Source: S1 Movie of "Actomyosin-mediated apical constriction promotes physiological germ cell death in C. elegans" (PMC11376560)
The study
In adult C. elegans hermaphrodites many healthy germ cells are removed by apoptosis during the pachytene stage of meiosis, apparently at random. The authors follow individual germ cells in living animals and ask what distinguishes those that die from those that survive.

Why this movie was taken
It is the wild-type reference recording. A young adult, about 72 h after the L1 stage, was held in a microfluidic device. Grey is the membrane marker SYN-4::GFP, outlining cell borders. Each frame is a 2.5D projection of the basal germ cell surfaces onto a curved mesh around the gonad, manually aligned over time. The coloured patches are segmented, tracked pachytene germ cells; colours are labels for following each cell, are reused, and do not report a signal. White asterisks are marks added by the authors to some cells. There is one panel, with 51 frames 7.5 min apart; the printed clock runs from 0 to 375 min. Scale bar 10 µm. The distal-proximal direction is not labelled in the frames.

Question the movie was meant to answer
How do the basal area, shape and position of individual germ cells change over time, and do cells differ from one another in behaviour and fate?

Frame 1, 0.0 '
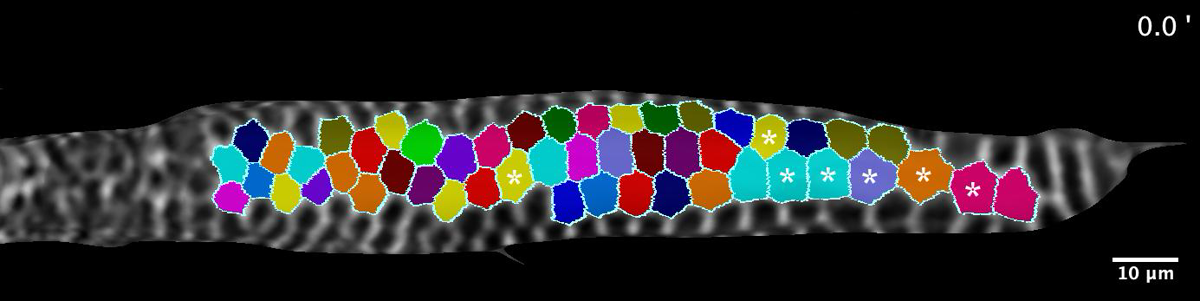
The C. elegans germline is a tube-shaped syncytium: each germ "cell" is a membrane-bounded compartment around one meiotic nucleus, and its apical side opens through a bridge into a shared cytoplasmic core, the rachis. The basal sides, seen here, face the somatic sheath cells. From other work, mitosis at the distal end feeds cells proximally through pachytene, cytoplasm flows through the rachis to growing oocytes, and about half or more of the germ cells die by CED-3 caspase-dependent apoptosis and are engulfed by the sheath. Because compartments share cytoplasm, a cell's volume can change by exchange through its bridge, so basal area may hint at who gains and who loses. The experiment follows that cell by cell.

At time zero the tracked pachytene cells form a tightly packed, mostly five- or six-sided sheet, outlined by SYN-4::GFP, with no obvious gap or collapsed cell. Cells are about 5 µm across toward the narrow-celled end and nearer 7 µm toward the tapering end, so proximal is probably the latter, where pachytene cells usually enlarge. Seven cells carry asterisks, mostly in that larger-celled region. They do not yet look consistently different from their neighbours, so this frame alone cannot reveal their fate.

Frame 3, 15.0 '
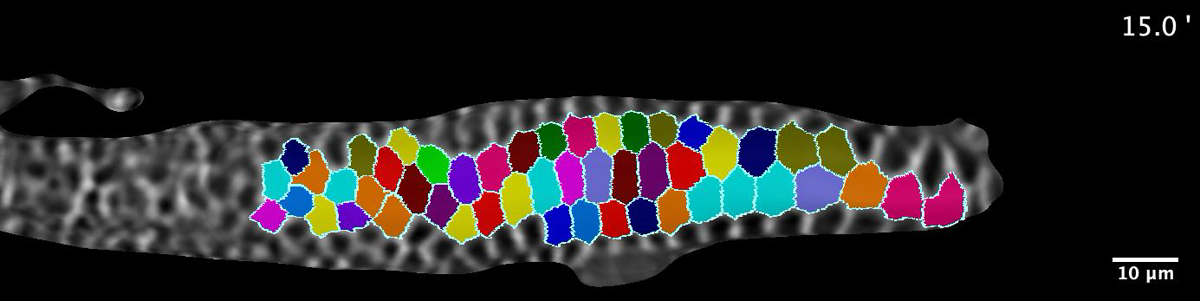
The germline deforms as one cohesive sheet, and no tracked cell is lost. The tracked row shortens along the gonad from about 125 to 110 µm, mostly in the second 7.5 min, while many mid-region cells become narrower along the axis and taller around the tube. Because neighbours change together and largely keep their contacts, this is probably mechanical strain from body movement or sheath contraction rather than each cell's own growth or death programme. Changes in the curved projection could add to it.

The larger cells at the presumed proximal end change shape less uniformly. One of the last two draws out a point toward its neighbour at 7.5 min and loses it by 15 min, and the other becomes notched. Such short-lived distortions are not evidence of collapse, so sustained change relative to neighbours is what matters for fate. The asterisks mark cells only in the opening frame; the marked cells themselves persist.

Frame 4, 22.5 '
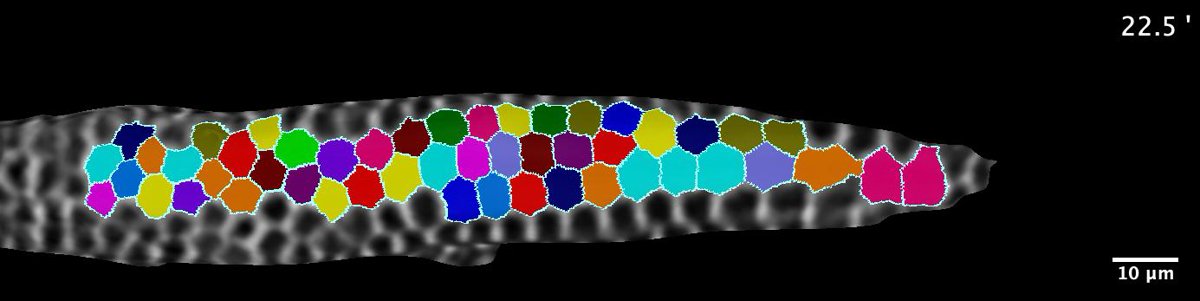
The germline recoils: the tracked row, compressed to about 110 µm at 15 min, stretches to roughly 130 µm, slightly beyond its opening length, while the gonad becomes slimmer. Mid-region cells that had been squeezed tall and narrow return to rounder polygons, and every tracked cell persists with largely the same neighbours. This quick reversal supports the earlier reading of passive, tissue-wide strain, probably from body movement or sheath contraction, with the cohesive syncytium springing back. Membranes are also crisper now, so blur or a poorer surface fit may have exaggerated the distortion at 15 min.

At the presumed proximal end, the last two cells regain broad, full outlines and the notch disappears, so that distortion was not the start of collapse. Their distal neighbour now tapers to a point toward them. Like the earlier point, this could be local tension or a segmentation artefact, and it says nothing yet about fate.

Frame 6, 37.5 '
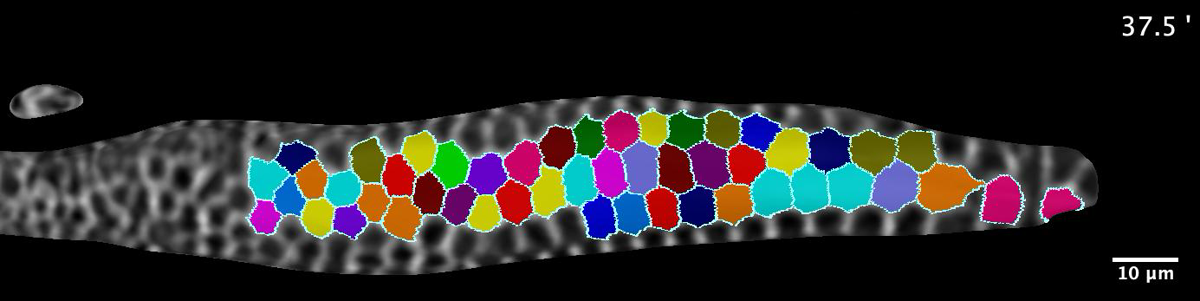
The germline goes through a second, milder squeeze and release without losing a tracked cell. At 30 min the mid-pachytene compartments narrow along the gonad and become taller around it, then mostly round up again by 37.5 min with the same neighbours. This again suggests passive strain on a cohesive syncytium. The whole row also shifts toward the presumed proximal end, but the order of cells is unchanged, so body movement or alignment is likelier than proximal flow.

The much larger compartments exposed past the row at 30 min look like the gonad bend, strengthening the proximal assignment. Here the last two cells lose their broad contact, touching only at a point by 30 min and separated by 37.5 min, when the terminal cell's outline is much smaller. This could be real basal narrowing or displacement, but it enlarged just beforehand and now meets the projection's edge, so truncation is likely and death cannot be inferred. Their distal neighbour's point vanishes and returns, arguing against steady collapse.

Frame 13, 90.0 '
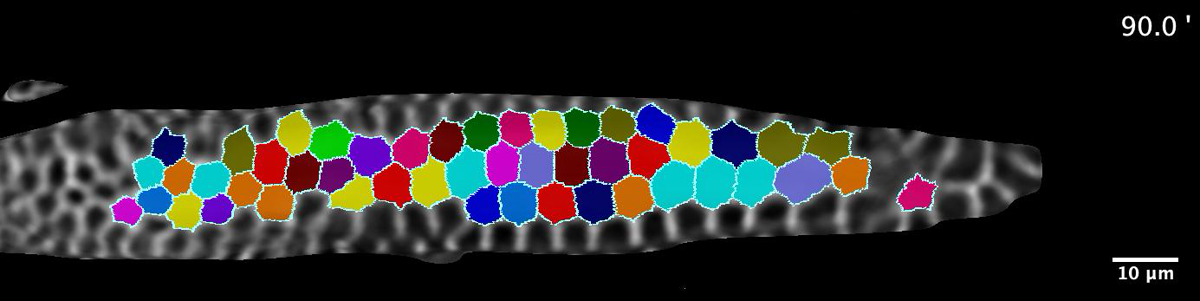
Most pachytene germ cells hold their size and neighbours, while two compartments near the presumed proximal end lose about half their basal area. The most proximal one still tracked peaks at about 38 µm² at 45 min, falls sharply by 52.5 min and then stays at 14–20 µm², roughly half its 37.5 min area at 90 min. The packed cells just distal to it do not shrink together, so tissue-wide strain explains this poorly. It may be losing volume to the rachis through its bridge, though narrowing of its basal face alone would look similar. Shrinkage makes it a candidate for death, but it still persists.

Its nearest tracked distal neighbour follows a less even course: about 42 µm² at 45 min, 17 µm² by 60 min, back to 35 µm² at 75 min, then down again to 23 µm² at 90 min. The regrowth was partial and brief, so this cell is a second candidate rather than a clear case of recovery. By 82.5 min the two are separated by tissue with only diffuse membrane signal.

The terminal cell is untracked from 45 min, yet outlined compartments still occupy its expected place. Lost tracking is therefore likelier than death.

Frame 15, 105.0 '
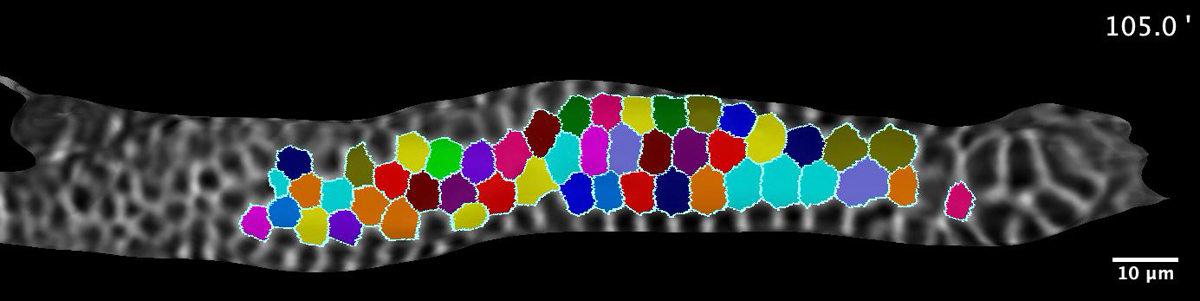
The germline is squeezed again, and every tracked compartment survives. The tracked row changes little by 97.5 min, then shortens from about 125 to 112 µm by 105 min as mid-pachytene cells become narrow and tall with mostly unchanged neighbours, so this is probably passive strain again. Beyond the row, the large compartments fanning around the presumed bend further support that end being proximal.

The dwindling proximal compartment holds its size until 97.5 min, so its shrinkage is not strictly continuous. Its further narrowing at 105 min coincides with the squeeze and cannot be credited to volume loss alone. Its distal neighbour becomes notched and falls to about 12 µm², then refills only to 19 µm², well under half its size at 37.5 min. Each rebound of this cell is smaller than the last, so a net decline is now likelier than a reversible dip.

Near the distal edge, one compartment abruptly loses about half its basal area while adjacent cells do not. Mid-row, a wedge-shaped cell contracts into a smaller oval along the row's border. Either could be losing cytoplasm through its bridge, but displaced segmentation or basal narrowing remains possible, and neither shows death.

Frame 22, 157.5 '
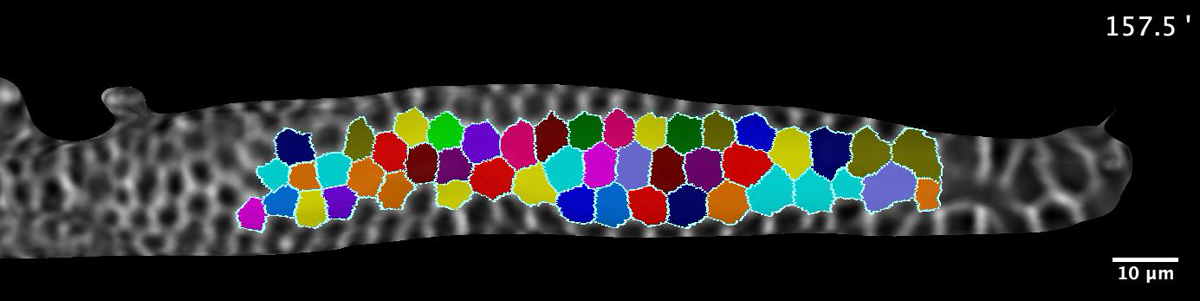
The shrinking proximal compartment is lost from tracking. It still has an outline at the gonad's tapered end at 112.5 min, is about 3.5 µm across at 120 and 127.5 min, then has none at 135 min although the tissue proximal to the row is exposed. Its place now shows diffuse membrane signal without cell outlines, so the basal compartment itself is probably gone and failed tracking alone is a weak explanation. Its long decline fits volume loss before apoptosis, with the remnant probably engulfed by sheath, but no corpse is visible.

Another candidate stands out, two cells distal to the row's lower proximal end. Near its neighbours' size at 105 min, it falls from about 29 to 14 µm² by 135 min and then holds there, about half the area of the two cells just distal to it at 157.5 min. The adjacent compartments stay large, which argues against tissue strain. The small cell at the row's proximal end never recovers and dwindles to about 13 µm². The large cell between these two pushes upward and separates two upper neighbours from 112.5 to 142.5 min, but they rejoin by 150 min, so that neighbour exchange is reversible.

The distal-edge compartment I flagged re-expands by 120 min, so that drop was transient. The mid-row oval regains corners and persists, still small. Its neighbour dips at 150 min and refills.

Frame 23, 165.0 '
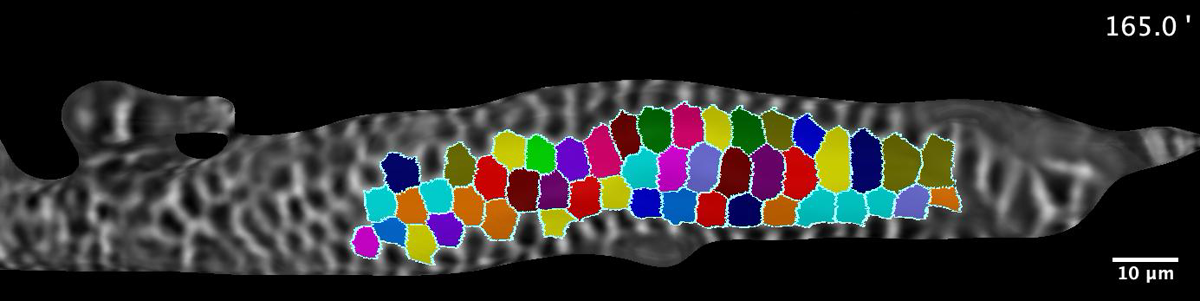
The germline undergoes its sharpest single-interval squeeze so far, and every tracked cell survives with its order intact. The tracked row shortens from about 107 to 93 µm in 7.5 min while the gonad thickens. The middle and proximal thirds shorten by about 18%, the distal third by only about 6%, so the compression is regional. Upper proximal compartments turn narrow and tall, as expected for axial compression of a cohesive syncytium, probably by body movement or sheath contraction.

The lower proximal compartments respond differently, becoming smaller in both directions. The large penultimate cell loses about half its basal area, and the two cells just distal to the candidate that has stayed small since 135 min shrink by roughly 30%, which narrows but does not erase their contrast with it; the candidate itself hardly changes. Losses in several adjacent cells during one squeeze fit local strain, foreshortening around the tube, or cytoplasm displaced into the rachis better than several simultaneous death programmes.

Mid-row, the starred cell two places proximal to the oval also drops by a third, from about 25 to 17 µm². Recovery after the tissue relaxes would be the informative test for all of them.

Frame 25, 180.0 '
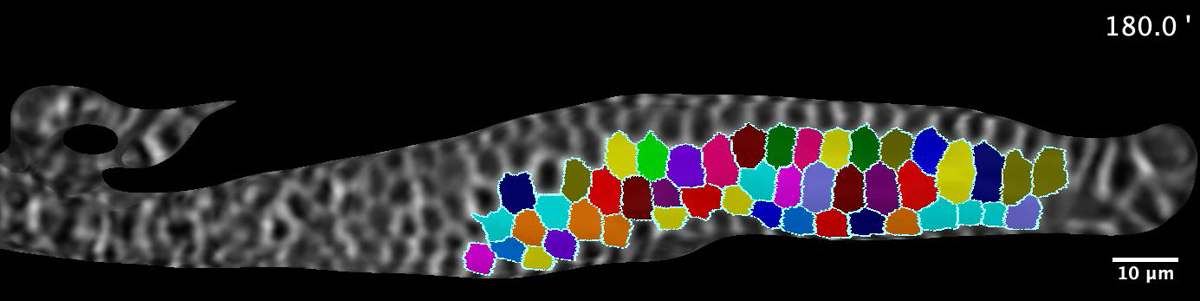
The germline relaxes and is squeezed again: the tracked row lengthens from about 93 to 102 µm by 172.5 min, then returns to about 92 µm. During relaxation, the large penultimate compartment re-expands from about 19 to 33 µm² and the second cell distal to the small candidate from 23 to 32 µm², so their losses at 165 min were mostly reversible strain or foreshortening. The candidate itself stays small, and its immediate distal neighbour regains little, reaching only 22 µm² after 27 µm² at 157.5 min. The starred mid-row cell does not refill either, dropping to about 15 µm² as the tissue relaxes. Failure to rebound marks these cells out, as expected if they were losing cytoplasm through their bridges, although basal narrowing alone remains possible. At 180 min the lower row flattens again against the gonad's projected edge, so that frame cannot test size further.

The small terminal cell of the lower row loses its outline between 165 and 172.5 min, after a long period at reduced size, while its neighbour broadens toward the vacated place. Tissue there remains exposed but shows only diffuse membrane signal, so edge truncation and simple lost tracking are weak explanations. Death with engulfment is plausible, but no corpse is visible.

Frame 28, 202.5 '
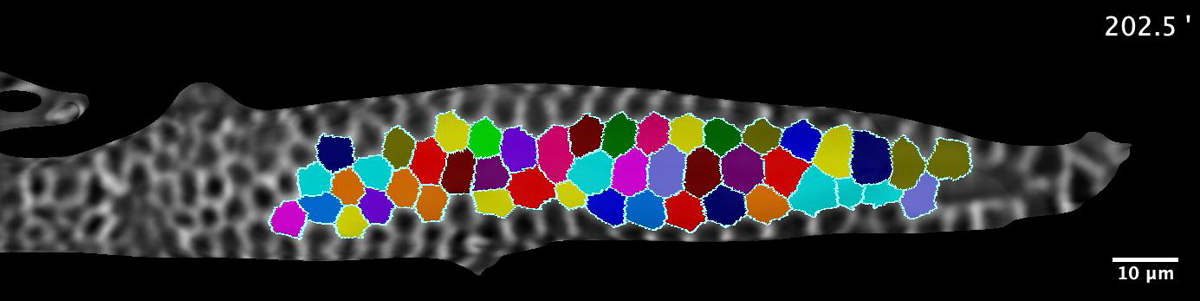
The germline springs back, is squeezed once more, and relaxes again without losing a tracked cell. The tracked row lengthens from about 92 to 104 µm by 187.5 min, shortens to 97 µm, then reaches about 107 µm. Most lower compartments that were flattened at the gonad's edge open into full polygons each time the tissue relaxes, so most of their basal loss was strain or foreshortening.

The small proximal candidate nearly collapses at 195 min, but the lower terminal cell beside it also dips to about 12 µm² and rebounds to 23 µm² by 202.5 min, so that dip is not a death signature. The terminal cell's rebound is incomplete, however: it had covered about 40 µm² at 157.5 min. The candidate then broadens along the gonad. Its immediate distal neighbour now stays similarly small, at 12–15 µm² even in relaxed frames, so I overstated the deficit as specific to one cell: adjacent compartments may all be losing volume through their bridges, or just narrowing basally.

The starred mid-row cell keeps dwindling, to about 11 µm², less than half its area at 157.5 min, whereas the nearby oval recovers to about 17 µm², close to its opening size. Small size and shrinkage are thus different things.

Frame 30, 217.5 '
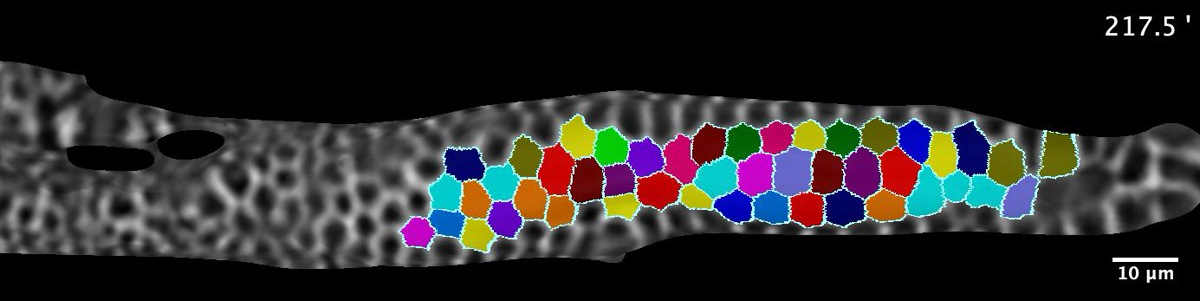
The germline stays comparatively relaxed and loses no tracked cell. The tracked row changes only from about 107 to 103 µm, then slides as a block toward the presumed proximal end between 210 and 217.5 min. With order preserved, this is body movement or realignment rather than germ cells flowing proximally.

The small proximal candidate and its immediate distal neighbour both stay small and persist, and the starred mid-row cell stays near 11 µm², so these compartments can hold a reduced basal area without rapid collapse. The large cell just distal to that pair, and the starred upper cell beside it, now narrow clearly along the gonad; the upper one falls from about 32 to 21 µm². Nearby cells also narrow somewhat while the distal half barely shortens, so mild local compression probably contributes; loss of cytoplasm to the rachis would need the narrowing to persist.

The upper terminal cell's point contact with its distal neighbour opens to a gap of about 2 µm. Its outer side meets the projection's edge, so local displacement or imperfect segmentation is likelier than death.

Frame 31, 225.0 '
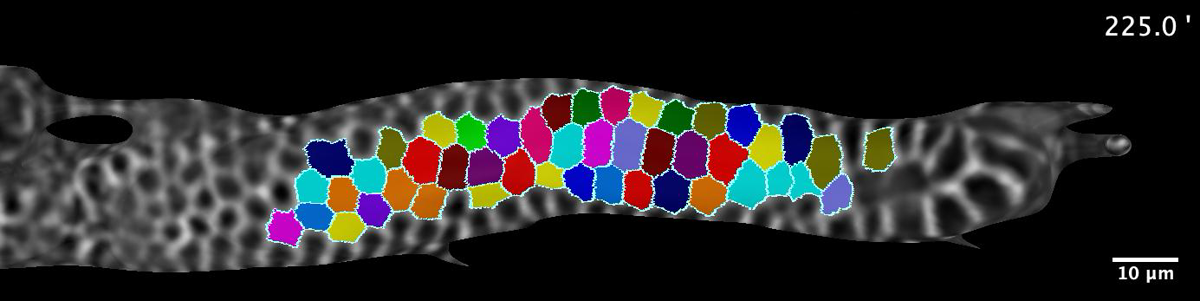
The germline is squeezed mildly, shortening the tracked row from about 103 to 97 µm, and no tracked cell is lost. The whole row slides back distally with its order intact. This reverses the shift at 217.5 min and supports body movement or realignment, not proximal flow, as its cause.

The large compartment just distal to the small pair broadens slightly despite the squeeze, at an unchanged area of about 27 µm², so its earlier narrowing was probably mostly local strain. The starred upper cell beside it narrows no further but regains little, at about 23 µm² after 32 µm² at 202.5 min, so slow loss of cytoplasm remains possible there. Of the pair, the proximal cell loses about a third of its area, to 13 µm², and its distal neighbour holds at about 14 µm². The compartment above the mid-row oval visibly enlarges, another example of reversible basal area.

The upper terminal cell persists, but its gap widens to about 3.5 µm even though it now lies clear of the projection's edge. Edge truncation therefore explains the gap less well than I suggested; an outlined, untracked compartment appears to lie between them.

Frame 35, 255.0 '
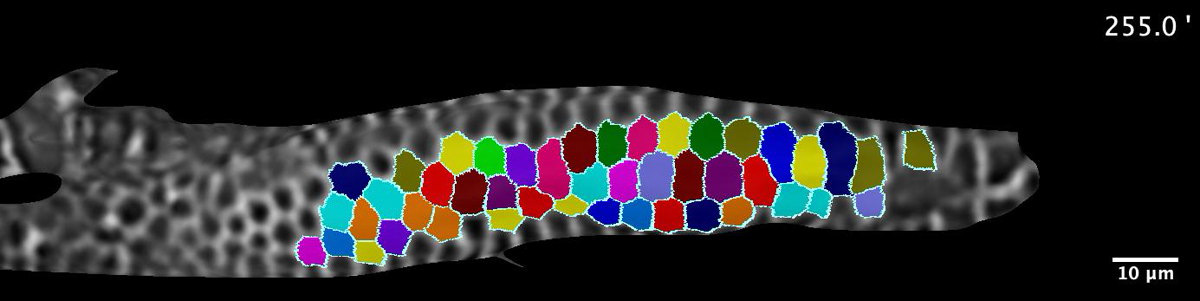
The germline loses the long-small proximal candidate from tracking, the first loss since the small terminal cell at 172.5 min. This compartment had stayed small since about 135 min and vanishes between 225 and 232.5 min, while the tissue relaxes and its site stays exposed. Only diffuse membrane signal remains there, and its small distal neighbour persists without enlarging, so lost tracking and a merger of the two are both unlikely. Slow volume loss through the bridge, then apoptosis and sheath engulfment, would fit, but no corpse is visible. The gap it leaves is not promptly filled by a tracked cell.

The upper compartment beside that site instead grows after 240 min, from about 27 to 44 µm², 1.6 times its 225 min basal area. It could be taking up rachis cytoplasm, but adjacent upper cells also grow taller while the lower row flattens by 255 min, so rotation or strain probably contributes. The small survivor's last dip, to about 9 µm², belongs to that flattening, as does a dip of the still-small starred mid-row cell.

The tracked row extends from about 97 to 108 µm, then shortens to 97 µm.

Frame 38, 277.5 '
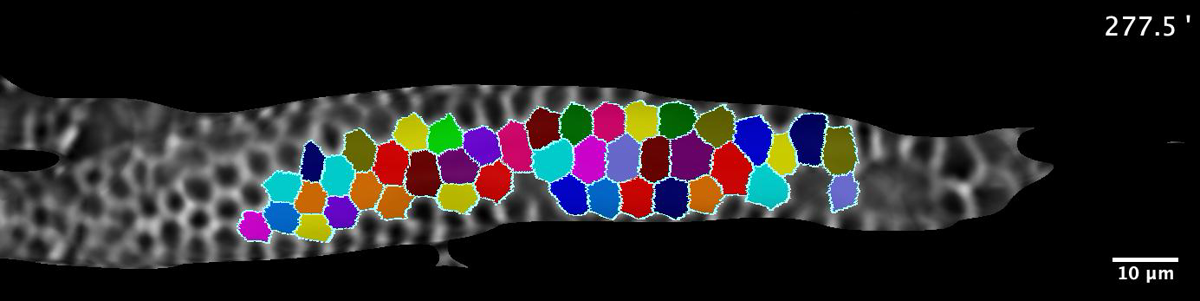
The germline loses three more tracked compartments as it relaxes. The small survivor of the proximal pair and the upper terminal cell disappear by 262.5 min, then the starred mid-row cell, once wedge-shaped, by 270 min. That cell fell from about 25 to 15 µm² between 157.5 and 172.5 min, stayed at 9–14 µm² for most of the next 80 min, and is only about 3.5 µm across before vanishing; neighbours then broaden partly into the vacated space. This fits slow volume loss through the bridge, then death and sheath engulfment, so its long persistence was delay rather than safety. The neighbouring oval, always small but not dwindling, persists.

At the sites of the pair's survivor and the starred mid-row cell, only diffuse membrane signal remains, so their compartments are probably gone, although no corpse is visible. The upper terminal cell is different: it had drifted only to about two thirds of its early area, and outlined compartments still occupy its expected place, which favours lost tracking.

The tall upper compartment shrinks back as lower cells open, supporting strain or rotation over lasting cytoplasm uptake. The upper distal-edge compartment drops to about half its basal area and stays narrow; as reversal is common, its fate is unclear.

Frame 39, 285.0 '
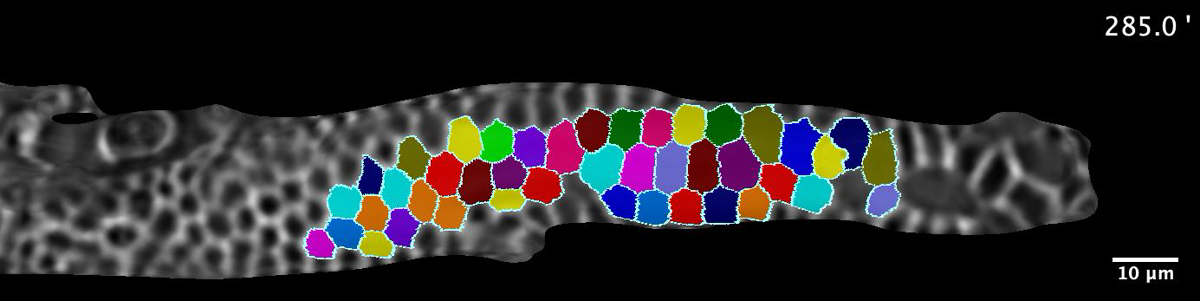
The germline is squeezed mildly and loses no tracked compartment. The row shortens from about 94 to 90 µm and shifts toward the presumed proximal end with its order intact, so body movement or realignment is likelier than germ cell flow. Upper proximal cells become taller as much of the lower row flattens, again suggesting strain or rotation. The larger compartments exposed beyond the row fit the approach to the bend.

The oval in the lower mid-row loses about a third of its basal area, from 18 to 12 µm², mostly by losing height, while the cell directly above shrinks by about a fifth and its proximal neighbour stays large. As much of the lower row flattens in the same interval, strain or foreshortening probably contributes; volume could also be leaving through the bridge. It becomes a cell to watch, not a dying one.

The upper distal-edge compartment stays narrow and tapers more to a point without collapsing. Near the proximal end, a small upper compartment, one of the starred cells, turns irregular but keeps its area of about 20 µm², so its fate is unclear.

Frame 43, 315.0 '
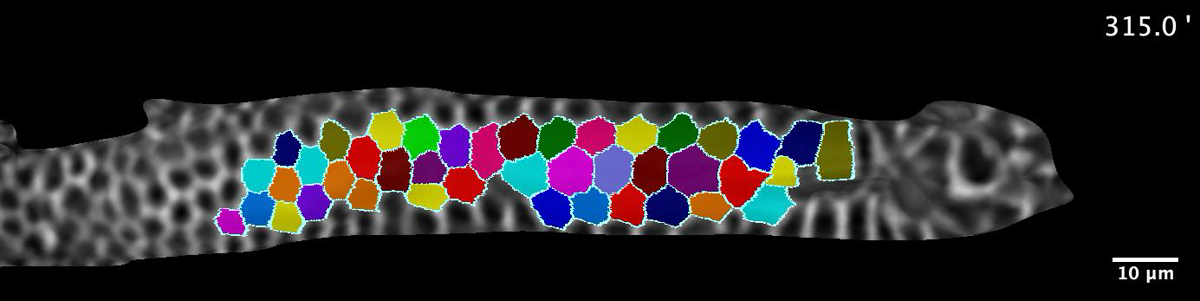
The germline relaxes and loses one more tracked compartment. The row lengthens from about 90 to 103 µm by 300 min, then settles near 97 µm, and by 315 min it has slid back distally with its order intact, so this is again movement or realignment. The starred lower terminal cell is about 16 µm² at 292.5 min and has no outline by 300 min. It had covered about 40 µm² until 157.5 min and had stayed at or below 23 µm² since 195 min. Its site shows only diffuse membrane signal, so death after prolonged shrinkage is likelier than lost tracking, although no corpse is visible.

The small upper compartment near the proximal end, irregular at 285 min, rounds up by 300 min and then shrinks to about 4 µm across, roughly 60% of its area. Its two lower neighbours broaden by 315 min, so tissue-wide compression cannot explain this. It may be losing cytoplasm through its bridge, making it the clearest new candidate for death, although it persists.

The oval I was watching refills, so its drop was transient. The upper distal-edge cell loses its taper and rounds into a polygon but stays small.

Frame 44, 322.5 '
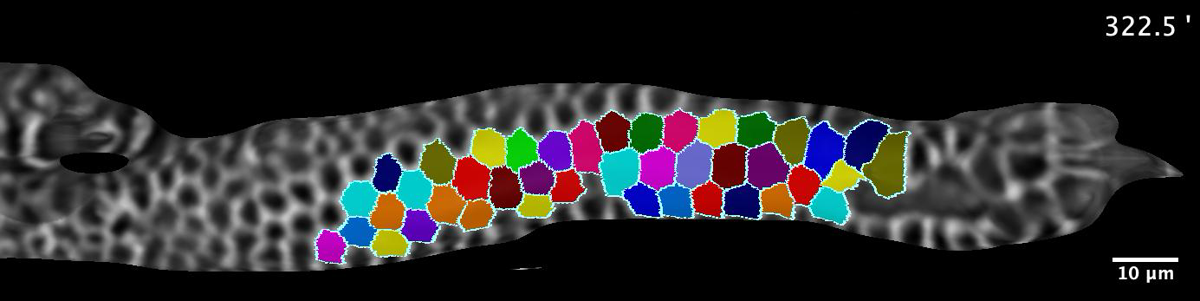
The germline is squeezed mildly again and loses no tracked compartment. The row shortens from about 96 to 90 µm and slides toward the presumed proximal end with its order intact, while its distal part tilts relative to the rest. This fits body bending or realignment rather than germ cell flow.

The small upper proximal compartment, my clearest death candidate at 315 min, keeps its reduced area of 13–14 µm² and only changes shape, from a compact polygon to an irregular wedge about 5.5 µm long. Its two lower neighbours lose about 25% and 40% of their basal area in the same interval. The candidate gains almost nothing of what they lose, so exchange of basal surface among these cells does not explain the swing, and the candidate's earlier loss has not been reversed.

Lower mid-row cells also become smaller where the gonad's edge draws inward, probably from local compression or foreshortening, which may account for the two neighbours as well. The upper distal-edge cell stays small and persists.

